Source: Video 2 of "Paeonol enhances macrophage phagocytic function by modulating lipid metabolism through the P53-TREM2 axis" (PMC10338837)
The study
The authors grow RAW264.7 cells, a mouse macrophage line, and test how lipopolysaccharide (LPS, a bacterial product), the plant compound paeonol, and the proteins P53 and TREM2 bear on phagocytosis and lipid metabolism.

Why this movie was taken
It is one of a set comparing untreated cells, cells given LPS, and cells given LPS plus paeonol. This file should be the LPS group: unmodified RAW264.7 cells kept in LPS (0.2 µg/mL) for 3 days. Fluorescent zymosan (yeast wall) bioparticles were added and filming on a laser scanning confocal microscope began at once. Single panel: grey appears to be transmitted light; green should be the particle fluorescence channel, though the paper does not explain the video colours. The methods give one image every 5 s for 30 min, but this file has 215 frames, so its exact timing is uncertain. No clock or scale bar.

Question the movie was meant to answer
How do LPS-treated macrophages behave around added particles, and do they take any up?

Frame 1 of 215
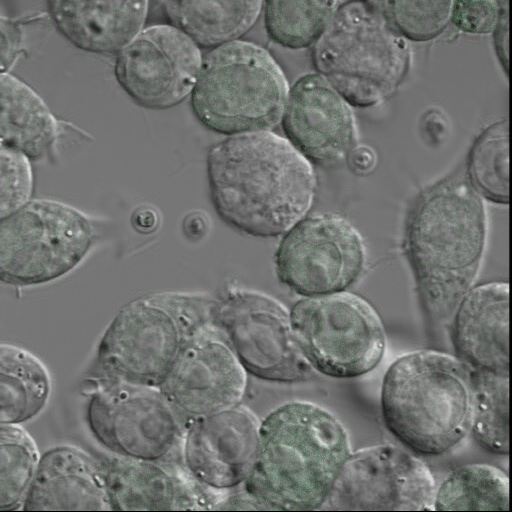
These are RAW264.7 macrophages, phagocytes that normally catch yeast wall through receptors such as Dectin-1 and TLR2. Binding drives actin to push membrane around the particle, and the resulting phagosome then fuses with lysosomes and acidifies. The experiment asks whether cells kept for three days in LPS, which TLR4 senses, still capture and engulf zymosan.

At the start the macrophages are crowded, mostly rounded and in contact, with large nuclei and prominent nucleoli. A few are elongated or put out fine processes, either exploratory filopodia or retraction fibres. Many hold small refractile granules, probably lipid droplets or lysosomes, which transmitted light cannot tell apart.

Four small, granular round bodies, about a third of a cell wide or less, are probably zymosan. Three lie free between cells, and one sits against a macrophage's margin, so contact may already have begun, though no cup is visible around it.

The sharpest free body, near the elongated macrophage, carries a weak fluorescence in its granular core, under a third as strong as the brightest macrophage's cytoplasm; the other three show none clearly. A signal outside any cell argues against a dye that lights only in acid, but the dye is not specified. Some macrophages carry a diffuse signal that is not evidence of uptake; autofluorescence or leaked dye could explain it. The brightest large macrophage, in the lower cluster, contains a rounded vacuole, possibly a phagosome or macropinosome, with no distinct fluorescent particle inside.

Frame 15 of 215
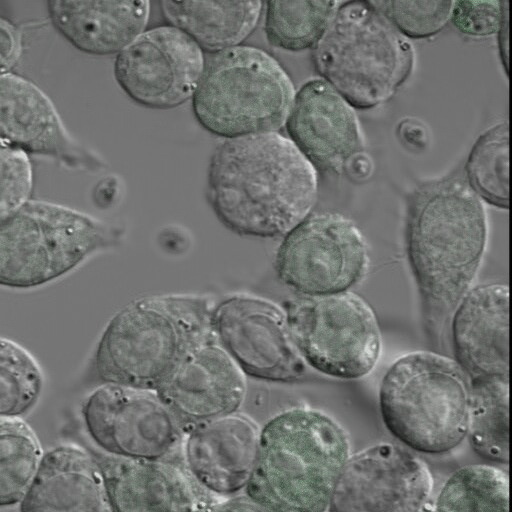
The elongated macrophage comes close to cupping a zymosan body but does not close around it. It sweeps the edge of its fan-like sheet up along the body's outer flank, so that by about frames 5 to 7 the body lies over the hollow of the curved edge; the body then moves off past the open side and the sheet shrinks to a short stub. An unclosed, sheet-like approach fits contact that made too few receptor bonds to hold, although the body may simply have lain above the sheet. Both free bodies here change focus and drift, which fits Brownian motion with some fluid movement. The macrophage above gathers its fine processes into a tapered extension.

By contrast, the body at the other macrophage's margin stays there as the free ones travel, which strengthens the case for tethering. No cup is resolved around it, and it remains without evident fluorescence.

In the lower cluster, a small ruffle rounds into a bleb-like protrusion, then fades, showing active cortical actin and membrane turnover rather than uptake. The vacuole in the brightest macrophage keeps its size and its sharp rim.

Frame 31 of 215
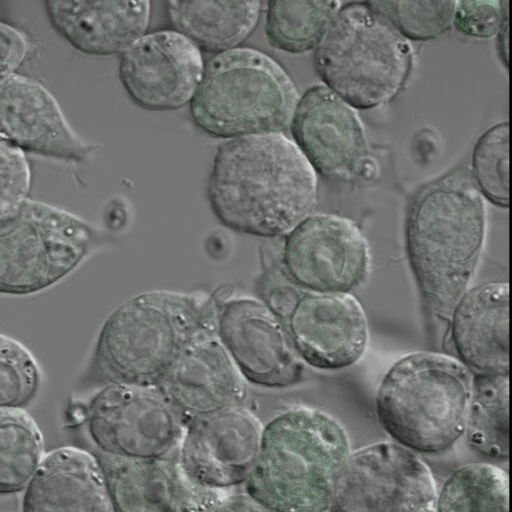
The macrophages are moving their membranes more actively, but no capture of a free particle is clear yet. The upper tapered macrophage extends its process, which branches near a wandering zymosan body, then withdraws into a short point with fine branches as the body drifts off. If they touched, adhesion again failed to hold. The marginal body instead shifts with its macrophage, further evidence of tethering, still without a resolved cup or bright signal.

Between the spindle-shaped macrophage and its round neighbour, a smooth round compartment comes into view and moves away from the round cell's edge, within a thin, weakly fluorescent sheet of cytoplasm. It is probably a macropinosome or other vacuole; an engulfed particle is possible, but no entry was visible. Curled folds on nearby cells suggest actin-driven ruffling, which can trap fluid.

The vacuole in the brightest macrophage persists, but its rim turns thinner and less even; it may be leaving the focal plane or beginning to shrink.

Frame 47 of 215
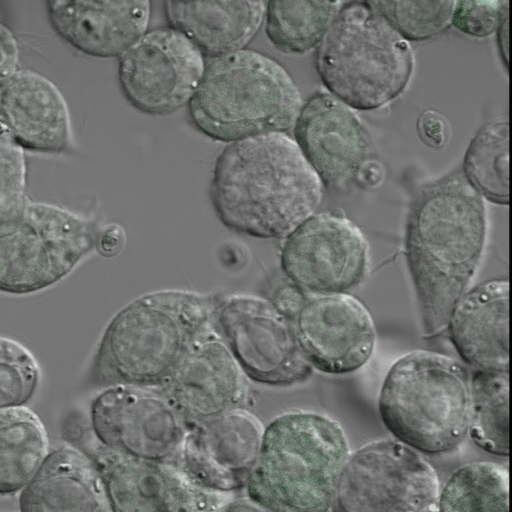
The elongated macrophage may now be making the first lasting catch of a free particle. A probable zymosan body lingers at its tip, slides along it and ends against the blunt point, while coming into focus. Earlier passers-by drifted off, so this looks like early receptor binding, probably helped by fine tip processes. No phagocytic cup is visible, and chance proximity remains possible.

A free body near the large spindle macrophage also comes into focus and now shows weak fluorescence in its granular core, as the first free body did at the start. Free particles therefore carry some signal whenever they are sharp, which makes a dye that lights up only inside acid phagosomes less likely and means that faint bodies are mostly out of the focal plane.

The upper tapered macrophage withdraws its process into a rounded edge, and the curved fold in the lower cluster collapses, consistent with actin-driven probing that found nothing to hold. The tethered body stays on its macrophage, uningested. The compartment in the thin sheet looks fainter and grainier, its identity still unresolved.

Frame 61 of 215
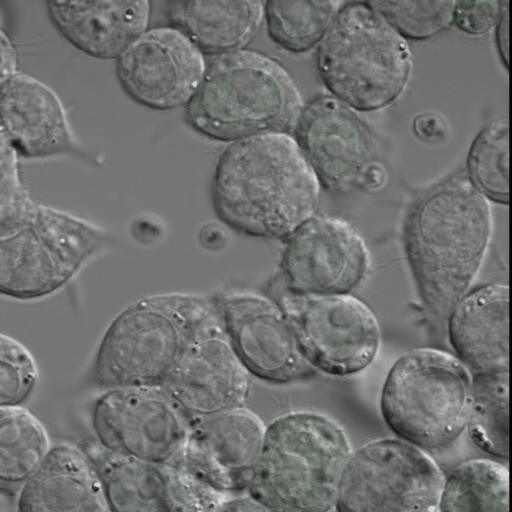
The elongated macrophage loses the particle I thought it might have caught. The zymosan body stays near the tip at first, then separates and drifts well into the open medium, so my suggestion of a first lasting catch now looks wrong. Contact, if it occurred, was brief and probably made too few receptor bonds to trigger a cup. The cell keeps a tapered point with fine processes. The macrophage above it again sends out a thin process, so the actin machinery for probing still works; a small granular cluster drifts in from the medium to lie at its tip.

The tethered body remains on its macrophage, uningested. In the lower cluster, the compartment in the thin sheet blurs beside the round cell late in the interval without clearly collapsing, so it has probably slipped out of focus.

Diffuse fluorescence falls to about half in the bright macrophages together, within about four frames near frame 56, after staying level from the start. Bleaching would fade gradually, so this is a change in imaging or in how the file was made, not a cell response.

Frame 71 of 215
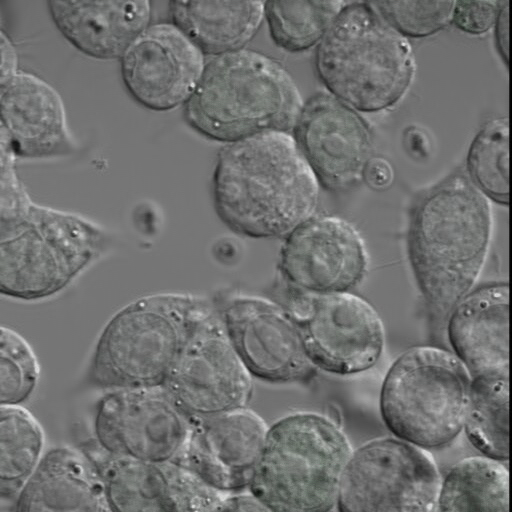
The macrophages still explore without engulfing. The tethered body keeps its hold on its macrophage but now stands out as a complete rounded outline just beyond the cell edge. No membrane climbs around it, so binding has not visibly led to a cup. The three free bodies drift and turn in the medium without being caught.

The upper tapered macrophage pulls its process back to a blunt corner, and the small granular cluster that had lain at its tip moves on through the medium, uncaught.

The brightest macrophage raises a thin, curved membrane fold that persists, probably an actin-supported ruffle, while the large spindle macrophage loses fine side processes to retraction or defocus.

Between the smaller spindle macrophage and its round neighbour, the round compartment sharpens again, which fits an enduring vacuole moving through focus. Without a visible entry or a distinct fluorescent particle inside, it is not evidence of uptake.

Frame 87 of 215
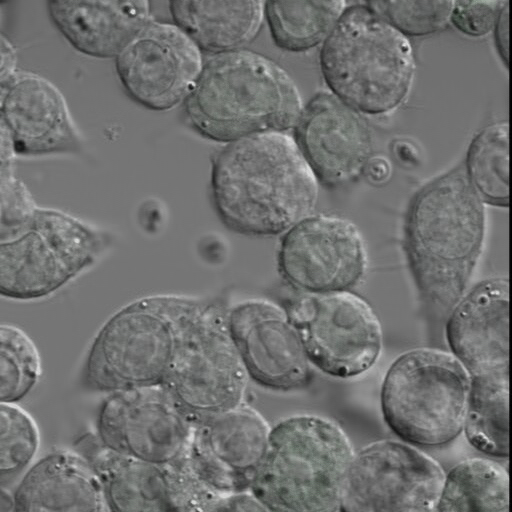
The macrophages keep reshaping their membranes, but still without a visible capture or engulfment. The brightest macrophage pulls its curved fold back into a smooth edge early in the interval. A ruffle this short-lived fits local actin assembly followed by disassembly, and it closed on no particle.

The smaller spindle macrophage exchanges its tapered end for a smooth, rounded lobe, probably as cortical tension and adhesion shift; a broad bleb would look similar. The compartment between it and its round neighbour persists, with no distinct fluorescent particle inside.

The tethered zymosan body remains complete and uningested. A free body drifts close beside it, but this looks like passive movement rather than macrophage pulling, as no process reaches it. The other free bodies remain uncaptured.

The large spindle macrophage again shows fine side processes, so their earlier disappearance was probably defocus rather than retraction. Binding that lasts without a cup suggests, for this one contact, that engulfment signalling is weak, though the cell may not be gripping the particle directly.

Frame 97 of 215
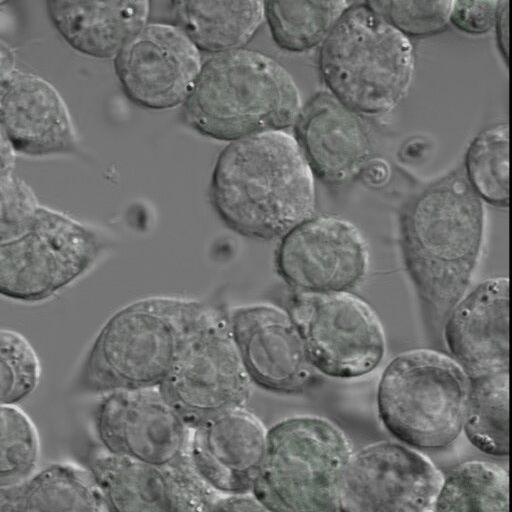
The large spindle macrophage is now reaching out: late in the interval a thin, folded sheet and fine processes appear on its upper flank, extending toward the tethered zymosan body. This looks like an actin-driven lamellipodium, though a small focal change may have helped reveal it. The tethered body keeps its full outline and position beside its original macrophage, so neither cell is visibly engulfing it, and the free body nearby drifts slightly without being drawn in.

The refractile granule beside the spindle cell's nucleus keeps the clear, ring-like look it already had earlier, so it is a standing vacuole or droplet seen slightly off its focus rather than newly taken-up fluid. A darker vesicle comes into view and persists in the elongated macrophage, while the nearest zymosan body remains outside.

The upper tapered macrophage extends a fine process again, and the smaller spindle macrophage's rounded lobe becomes more angular. Membrane remodelling continues, so failure to engulf is unlikely to mean general actin arrest.

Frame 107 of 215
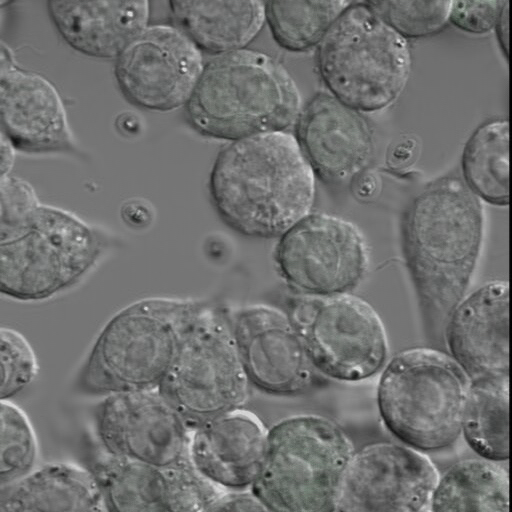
The large spindle macrophage reaches the tethered zymosan with its sheet but does not cup it. Its edge passes between the tethered and the free body, lies against the tethered body's rim, and then gathers into a compact, dark-edged fold there. As this happens the tethered body shifts by more than half its own width around its original macrophage's edge, keeping its full outline. The fold may have pushed it, so its attachment seems flexible and my case for firm binding is weaker. The free body on the fold's other side turns but stays outside. Another zymosan-like body comes into view between the upper cells, and others sharpen, through settling or refocusing rather than capture.

In the upper round macrophage, a small refractile granule pair leaves the contact with its neighbour and travels along the inside edge. This could be motor-driven transport of lipid droplets or lysosomes; nothing shows it entering the cell. A lower-cluster macrophage develops a bright curved rim over its round nucleus, probably as it rounds up, with no particle inside.

The fine thread between the spindle and a round macrophage bends, suggesting slackening tension. I see no clear engulfment.

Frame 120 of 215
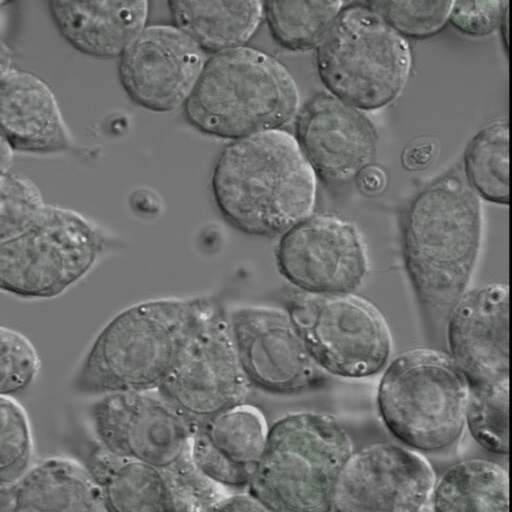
The large spindle macrophage gives up its reach toward the zymosan. Its dark-edged fold fades over the interval and is gone from its upper flank by the end, consistent with actin disassembly and withdrawal, although loss of focus could contribute. The free body that lay beside the fold blurs to a bright haze near the spindle cell, then sharpens again within a few frames, whole and clear of its edge, so the fold did not retain it and a blurred body here need not be an engulfed one. The tethered body stays beside its original macrophage with a complete outline and no cup.

In the lower cluster, the macrophage with the bright rim keeps its round, off-centre nucleus packed against that edge, with granular cytoplasm below. That favours a cell rounding up over a ruffle. The smaller spindle macrophage squares off its upper edge, and a line across its nucleus sharpens, perhaps a nuclear-envelope fold. Granules gather along its round neighbour's contact side, fitting organelle transport, with no visible particle entry.

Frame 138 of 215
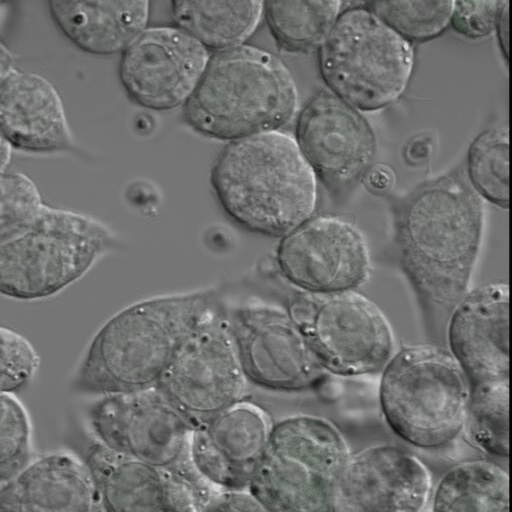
The large spindle macrophage now sends a fine process up to the nearby free zymosan body. From about frame 127 a thin strand rises from its tip and meets or passes the body's lower edge, and it holds there for the rest of the interval. In other phagocytes, filopodia touch particles and then retract to pull them in (PMC6032007); here the strand may have found the particle, but the body is not yet drawn down. The same cell broadens its upper end into thin shoulders, one toward the tethered zymosan and one toward its round neighbour, probably by actin-driven protrusion, although focus also shifts.

The tethered body edges slightly toward the spindle cell as its original macrophage develops a hazy taper beside it. It keeps a complete outline, so neither cell has visibly formed a cup. The free body blurs and sharpens in turn but remains outside.

The elongated macrophage broadens its tip without catching a particle. In the round macrophage with paired granules, the pair separates, fitting independent transport. The round cell at lower right shows fine strands at its margins, perhaps filopodia or retraction fibres. I still see no clear uptake.

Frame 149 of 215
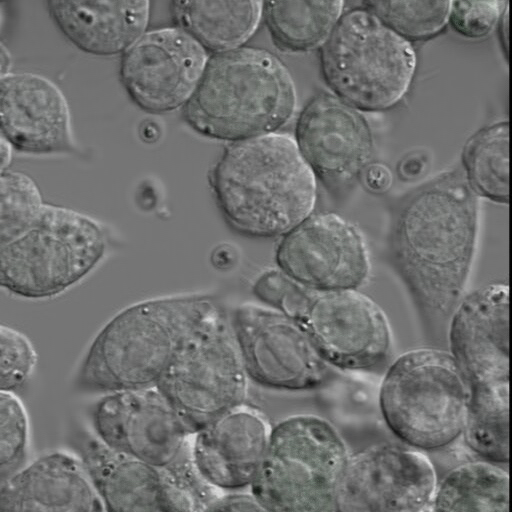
The large spindle macrophage's fine process swings aside and flattens onto the cell's upper edge by about frame 146, and over the same frames the free zymosan body begins to move down toward that edge and the tethered body. The timing would fit a filopodium pulling its particle in, but the strand leans away past the body rather than visibly shortening with it attached, so drift remains possible. The tethered body keeps its complete outline beside its macrophage, and the spindle's shoulders become less distinct.

The round macrophage in the lower cluster appears to be blebbing: a smooth lobe grows beside its persistent round compartment and below the neighbouring round macrophage. It begins as a small, faint outline, then enlarges most clearly late in the interval, with weakly fluorescent, nearly granule-free contents. That fits pressure pushing cytoplasm out where membrane has loosened from the actin cortex, although its stalk is not resolved, so either cell could be its source, and a focus shift sharpens it. The compartment keeps its own outline beside the lobe; neither looks related to uptake.

The elongated macrophage shortens its tip to a blunter end, its earlier spread having caught nothing. Other free bodies drift and sharpen in the medium, still uncaptured.

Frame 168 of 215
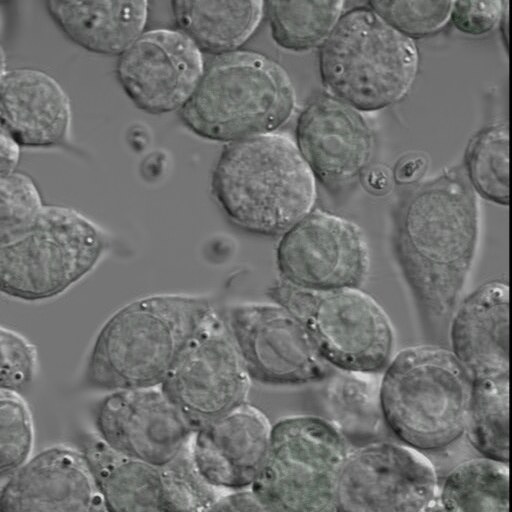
The round macrophage in the lower cluster takes its bleb back in. The smooth lobe shrinks, then becomes wrinkled and granular by mid-interval, leaving only a low granular patch against its neighbours. In other cells, blebs retract when actin and myosin rebuild a cortex beneath the detached membrane and pull it in; that probably happens here. The round compartment stays outlined within this cytoplasm as the lobe disappears, which favours a vacuole over a second lobe, still without evidence of uptake.

Late in the interval, a thin curved fold rises into the medium above the junction between the broad macrophages at the top of the lower cluster and the smaller spindle macrophage. It is probably an actin ruffle, and it encloses nothing.

The free zymosan beside the large spindle macrophage completes its move early, lying almost against the tethered body and close to the spindle's upper edge within a few frames, and it stays there as it sharpens. Its settling beside the cell that had reached for it fits a loose capture, but both bodies keep complete outlines, with no cup. Two other free bodies drift together in open medium, beyond any macrophage's reach.

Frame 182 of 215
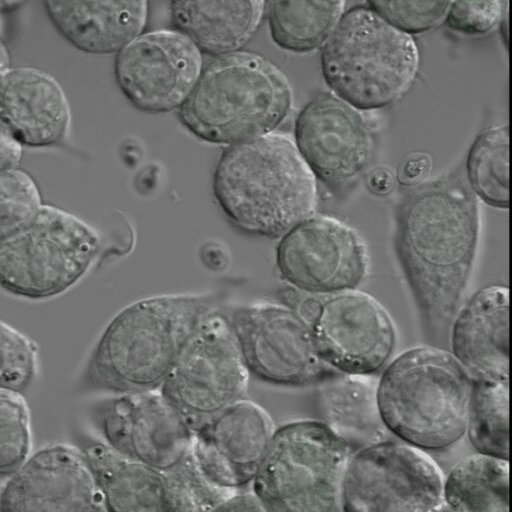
The elongated macrophage now raises its most conspicuous protrusion so far, a thin sheet that curls back into a hook beyond its tip. A haze at the tip sharpens into a curved rim within a few frames, and the hook then persists. This is probably an actin-driven ruffle lifting off the substrate, where Rac-driven branched actin typically pushes such sheets, although part of it may have been present below focus. It curls around medium alone: the nearest zymosan body sharpens out in the open without touching it, and the paired free bodies drift together, uncaught.

In the lower cluster, the earlier curved fold bends over briefly, then flattens to a faint streak, supporting a transient ruffle. The round compartment beside it sharpens, still without a distinct fluorescent particle inside. In the gap beside the brightest macrophage, a pale cell that had been only a blur gains a surface and granules, so part of another macrophage is spreading or rising into the focal plane.

The tethered zymosan and its companion keep complete outlines and hold their places beside the large spindle macrophage, with no cup from either neighbour. Protrusion clearly works in these cells; what is missing here is productive contact with particles.

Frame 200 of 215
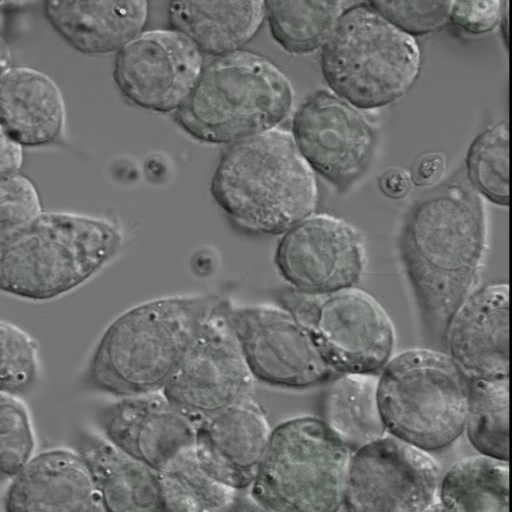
The elongated macrophage turns its probing into a real advance. Cytoplasm pushes into the thin hook within a few frames, and the hook's curved rim stays at the front as the leading edge of a narrow lobe. Granules follow into this lobe as it broadens into a wedge and the rim breaks up into fine spikes, before the tip draws back slightly to a point, leaving a net extension. This probably reflects a sheet pushed out by actin first and then filled by cytoplasm and organelles driven forward behind it, with myosin contraction as a likely motor. No zymosan body lies in the lobe's path, so it is spreading or migration rather than a phagocytic cup.

The macrophage beside the tethered zymosan sharpens its haze into a pointed taper, but the body and its companion shift together away from it, by about half a body width, alongside the large spindle macrophage. My view that the first macrophage holds this body is now weaker; the spindle may be holding the pair, or fluid may be moving them. Both outlines remain complete, with no cup.

The smaller spindle macrophage raises a fine peaked edge at its upper corner, another protrusion that encloses nothing.

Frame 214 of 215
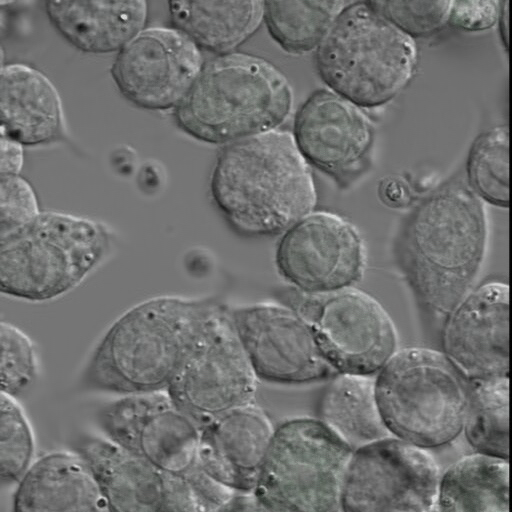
The macrophages end the movie still reshaping their edges, without any clear uptake. The elongated macrophage gives back much of its advance: its pointed wedge shortens into a blunter end and its granules shift back with it. The new edge probably lacked adhesions strong enough to resist myosin contraction.

Of the two zymosan bodies by the large spindle macrophage, the later arrival loses its crisp outline over the last few frames, becoming a bright, hazy patch closer to the cell's upper end, while the long-tethered one stays sharp and complete. The same body blurred to a similar haze twice before, near frames 114 and 126, and each time came back whole, so tilting or rising out of focus is the likelier reading; early engulfment cannot be excluded because the movie stops here, and no cup is resolved. The macrophage opposite spreads its taper into a clearer thin sheet, short of either body. The other free bodies drift uncaught.

In this field, membrane movement and occasional contact continue, but productive capture is not demonstrated. With few particles and one focal plane, this movie alone cannot show that LPS impaired phagocytosis.

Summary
RAW264.7 macrophages take up yeast wall when surface receptors bind it firmly enough for actin to build a cup that closes into a phagosome. Here the moving membrane was visible, but a closing cup was not. At 5 s per frame the file spans about 18 min; the companion Video 1, with 360 frames, fits 30 min at that rate.

Most macrophages stayed rounded and crowded while a few probed. The elongated cell curved its sheet along a zymosan body at frames 4–8 and met one again around 47 (about 4 min), but both times the body left. The large spindle macrophage laid a folded sheet against the tethered body at 97–107 (8–9 min) and lost it by 120. From 127 it held a fine process to a free body, which settled beside it by about 152 (13 min). A bleb-like lobe grew in the lower cluster by 149 and shrank by 168. The elongated macrophage advanced by 200 and partly withdrew by 214.

One zymosan body followed its macrophage early, then shifted toward the spindle cell. Diffuse fluorescence halved within about four frames near 56, an imaging or file change rather than bleaching or biology.

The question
The movie answers partly. The macrophages ruffle, reach, touch and loosely hold particles without visibly enclosing them. One zymosan body sits beside cells with its outline complete from frame 1 to 214. In other RAW264 cells, cups on zymosan form within 2–3 min of binding (PMC4502309), so a long stay without a cup points to weak binding or stalled engulfment.

I saw no clear uptake. At 214 a second body beside the spindle cell is hazy, most likely from defocus, as it had blurred and recovered before. Uptake is recognisable in this kind of film: in Video 1, presumably untreated cells, one macrophage wraps a body by about frame 150 and takes in a second by about 220, both then sitting as ringed bodies inside it; in Video 3, presumably LPS plus paeonol, two cells end with such bodies. That agrees with less uptake in LPS, but with one field per file, about five particles here and uncertain labels, it does not establish it. Out-of-plane uptake could be missed.

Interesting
1. The spindle macrophage touches or nearly touches two bodies and ends with both beside it, yet cups neither. Capture without engulfment is possible, or fluid may have moved them. I am fairly sure of the positions and the fine process, less of adhesion or pulling. Gentle flow or optical-trap pulling, with and without Dectin-1 blockade, and an actin reporter would test it.

2. The elongated macrophage fills its thin hook with cytoplasm and granules at 184–195 before giving ground. The granules could be lipid droplets or lysosomes; they also turn bright or dark with focus, so their number is unsure. Confidence is good for the filling, low for the identity. Z-stacks with a neutral-lipid dye and a lysosomal dye would separate these.

3. In the lower cluster, a lobe appears and retracts while the neighbouring round compartment persists. The lobe is probably a bleb and the compartment a vacuole. Confidence is moderate for the bleb, low for the compartment. Membrane and actin reporters, a fluid-phase dye and myosin inhibition would test both.

